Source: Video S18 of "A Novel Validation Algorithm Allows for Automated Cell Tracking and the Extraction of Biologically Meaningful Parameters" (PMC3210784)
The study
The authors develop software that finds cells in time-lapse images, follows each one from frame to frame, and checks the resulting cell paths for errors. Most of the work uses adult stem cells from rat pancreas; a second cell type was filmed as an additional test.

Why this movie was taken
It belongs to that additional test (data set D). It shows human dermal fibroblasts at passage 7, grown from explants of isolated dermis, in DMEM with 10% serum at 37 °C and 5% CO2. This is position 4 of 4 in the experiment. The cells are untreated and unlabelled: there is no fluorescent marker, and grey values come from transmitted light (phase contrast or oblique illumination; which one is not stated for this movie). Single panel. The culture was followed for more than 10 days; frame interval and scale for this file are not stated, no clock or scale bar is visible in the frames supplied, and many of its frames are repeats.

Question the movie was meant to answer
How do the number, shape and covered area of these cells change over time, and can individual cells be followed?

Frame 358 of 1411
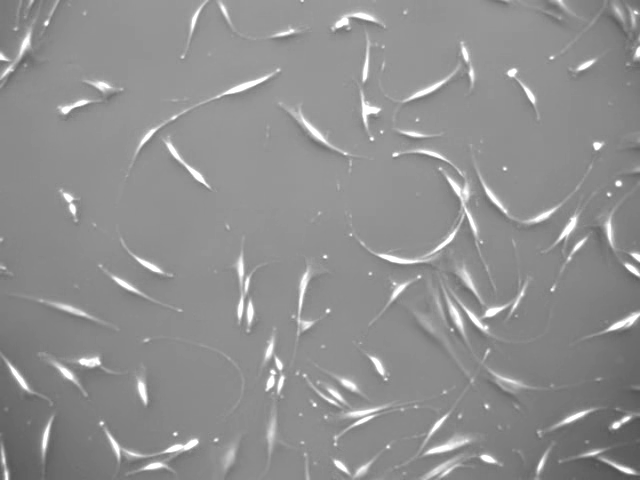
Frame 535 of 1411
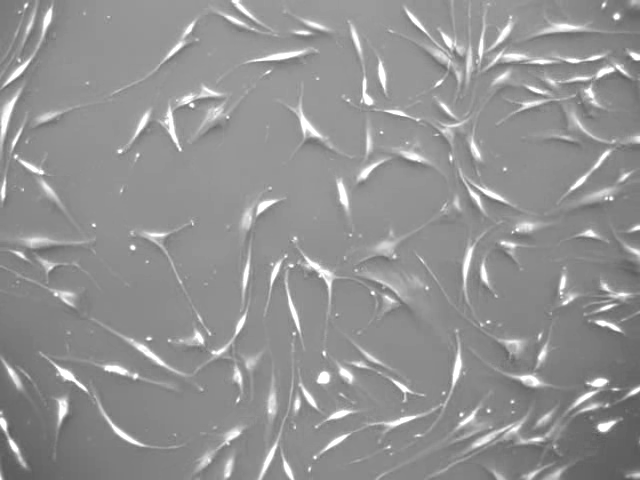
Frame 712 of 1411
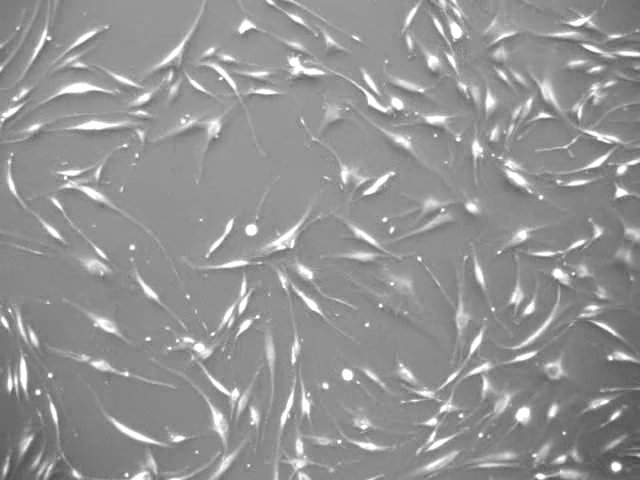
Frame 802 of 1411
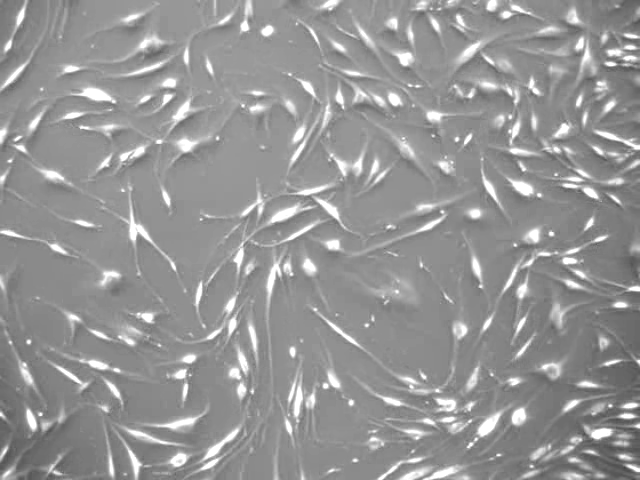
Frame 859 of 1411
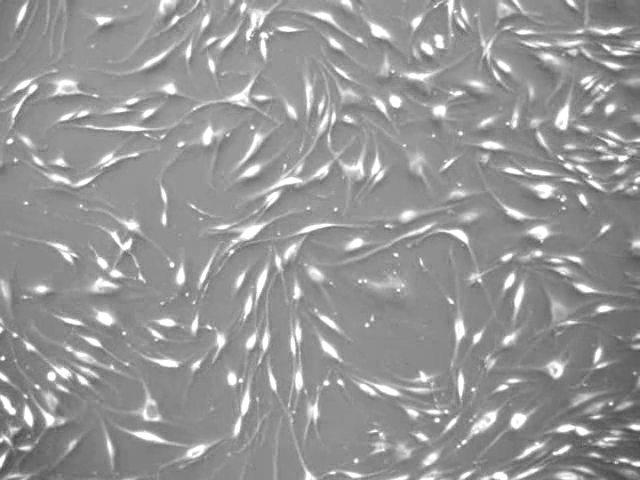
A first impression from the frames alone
A second settled, undivided fibroblast with its own sparsely occupied clearing. The notes treat the polygon and the late rounded cell as separate, but the close-ups show one apparent cell. It is a spindle at 358-535, shows a dark-centred ring at 605-859, is a bright oval at 922-967, a ring again near 1018, a short spindle at 1153 and a rough ball from 1207. Over frames 712-1411 it drifts by only about a cell body. No sister appears in any sampled frame, while the notes put the population at about 90 rising to 315. It keeps changing shape and stays attached, which argues against a corpse or a brief mitosis. Neighbours remain sparse around it, as around the broad, flat cell. If it excludes neighbours, through a thin wide lamella, altered matrix or secreted factors, the first pocket is not a one-off. Exclusion and arrest are inferences.

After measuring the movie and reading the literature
One settled skin cell in a sparse patch
One human skin fibroblast (1 of 1 followed frame by frame) showed no division for about a week and ended up with unusually distant neighbours; part of the gap held what looks like its own thin body, but whether that fills the gap or keeps others out was not tested.

Three things could not be tested: the outline of the cell's thin parts, its cell-cycle state, and whether it repels neighbours. What follows concerns one cell.

The first reader suspected that a settled polygon in mid-movie and a rounded cell late in the movie were one fibroblast. That is right. All 356 kept frames from 346 to 1411 show one cell passing from spindle through dark-centred ring, bright oval, ring, short spindle and bright ball, with no split or sister. One division elsewhere is plain in the same kind of strip. At about 10 minutes per frame (Fig. S2), that is about 178 hours.

Stillness is ordinary: it drifted 27 px over frames 712-1411, and 21 of 60 surviving tracks moved 30 px or less. Isolation came late. Its neighbour distance was ordinary until about 700, rose, fell near 1000-1060 as a spindle came within about 21 px, then became extreme after 1120. Over 1060-1411 it averages 34.9 px against a median of 20.7, the widest of 119 complete tracks. The cell was picked for isolation, so this rank carries no formal weight.

What fills the gap? In frames about 631-760 a grey, fan-shaped sheet 35-40 px wide lies between its processes on one side. The simplest reading is a large flat cell occupying its own footprint, which I put at 60%. Evidence against is real. Body area predicts spacing only weakly (about 0.3), and none of the 6 tracked cells with larger bodies is more widely spaced. The sheet cannot be followed later because of compression. Chance plus selection remains a serious rival, and active exclusion is untested.

Wide spacing is not peculiar to this field: 3 of 142, 4 of 136 and 4 of 96 settled tracks in the other positions pass the same cut over 1060-1411, against 2 of 119 here. Over 712-1411 none passes in any position, the target included. Several have small bodies, and none was checked for division, so the full combination is not shown to repeat.

Arrest is not shown. Density rises about fourfold after frame 346, so with random timing about a quarter of cells would not divide, before any crowding effect.

The source paper plots only population curves for these cells (text). The nearest opened paper already reports senescent cells that look like empty spaces because they are so widely spread (PMC8907270). What is left is one unlabelled dermal fibroblast, a case of a known kind at most.

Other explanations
(1) Ordinary spread of spacing plus after-the-fact choice, about 25%. For: some track must rank first; ordinary before 700; equal or wider spacing (up to 36.8, 36.9, 42.6 px) in S15, S16, S17. Against: stays at the 97th-100th percentile over 1120-1411, though in a settled field this is nearly one measurement.
(2) Active exclusion by altered matrix or secreted factors, about 10%. For: wider spacing than the 6 larger-bodied tracks. Against: ordinary early; cells approach to about 21 px; a visible sheet is simpler. Untested.
(3) Dead or dying cell, about 2%. Against: shape keeps changing, processes extend and retract, no fragmentation.
(4) Prolonged mitosis, under 1%. Against: rounded phases last hours and end in ring or spindle shapes without daughters.
(5) Tracking swap, about 2% for 346-1411; higher before 346.
Arrest is a separate question: density rises about fourfold from frame 346 to the end (Fig. S2A). With random division timing about a quarter of cells would not divide in that span (inference); crowding adds to it. So one undivided cell is weak evidence of senescence.

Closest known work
Nearest, PMC8907270 (opened passages): in confluent MDA-MB-231 cultures, senescent cells of hugely enlarged area 'very much appear to be empty spaces, free of cells', with active cells moving along their boundary. Same: an apparent clearing that is one spread cell, if the favoured reading holds. Differs: cancer line, far larger cells, neighbours adhere to the border. Left as new: only one unlabelled dermal fibroblast followed for about a week.
PMC3413708 (opened passages): fibroblast cultures as mixtures of proliferating, arrested and senescent cells; in a preliminary experiment, medium from senescent cells did not impair growth of young cells (does not test repulsion).
PMC5472740 (opened passages): skin fibroblast cultures contain varying shares of weakly dividing, SA-beta-gal-positive cells; no tracking or spacing.
PMC3424640 (opened passages): flattened, enlarged, non-dividing but metabolically active cells are the standard description of senescence.

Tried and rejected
Automatic tracking before about 520 failed because the dim spindle fell below threshold; replaced by hand-set points. Frame-difference maps to detect a lamella were limited by block compression: quiet areas follow codec blocks, so they show neither bare ground nor lamella. Net drift as a sign of special stillness rejected: many cells settle. Automatic tracks lose cells (60 of 134 survive from 712), so ranks apply only to trackable cells. The size argument is weaker than I first wrote: 0 of 6 larger-bodied tracks has wider spacing. Calling the wide-spaced cells in S15-S17 'the same kind' was too broad, since several have small bodies and none was checked for division.

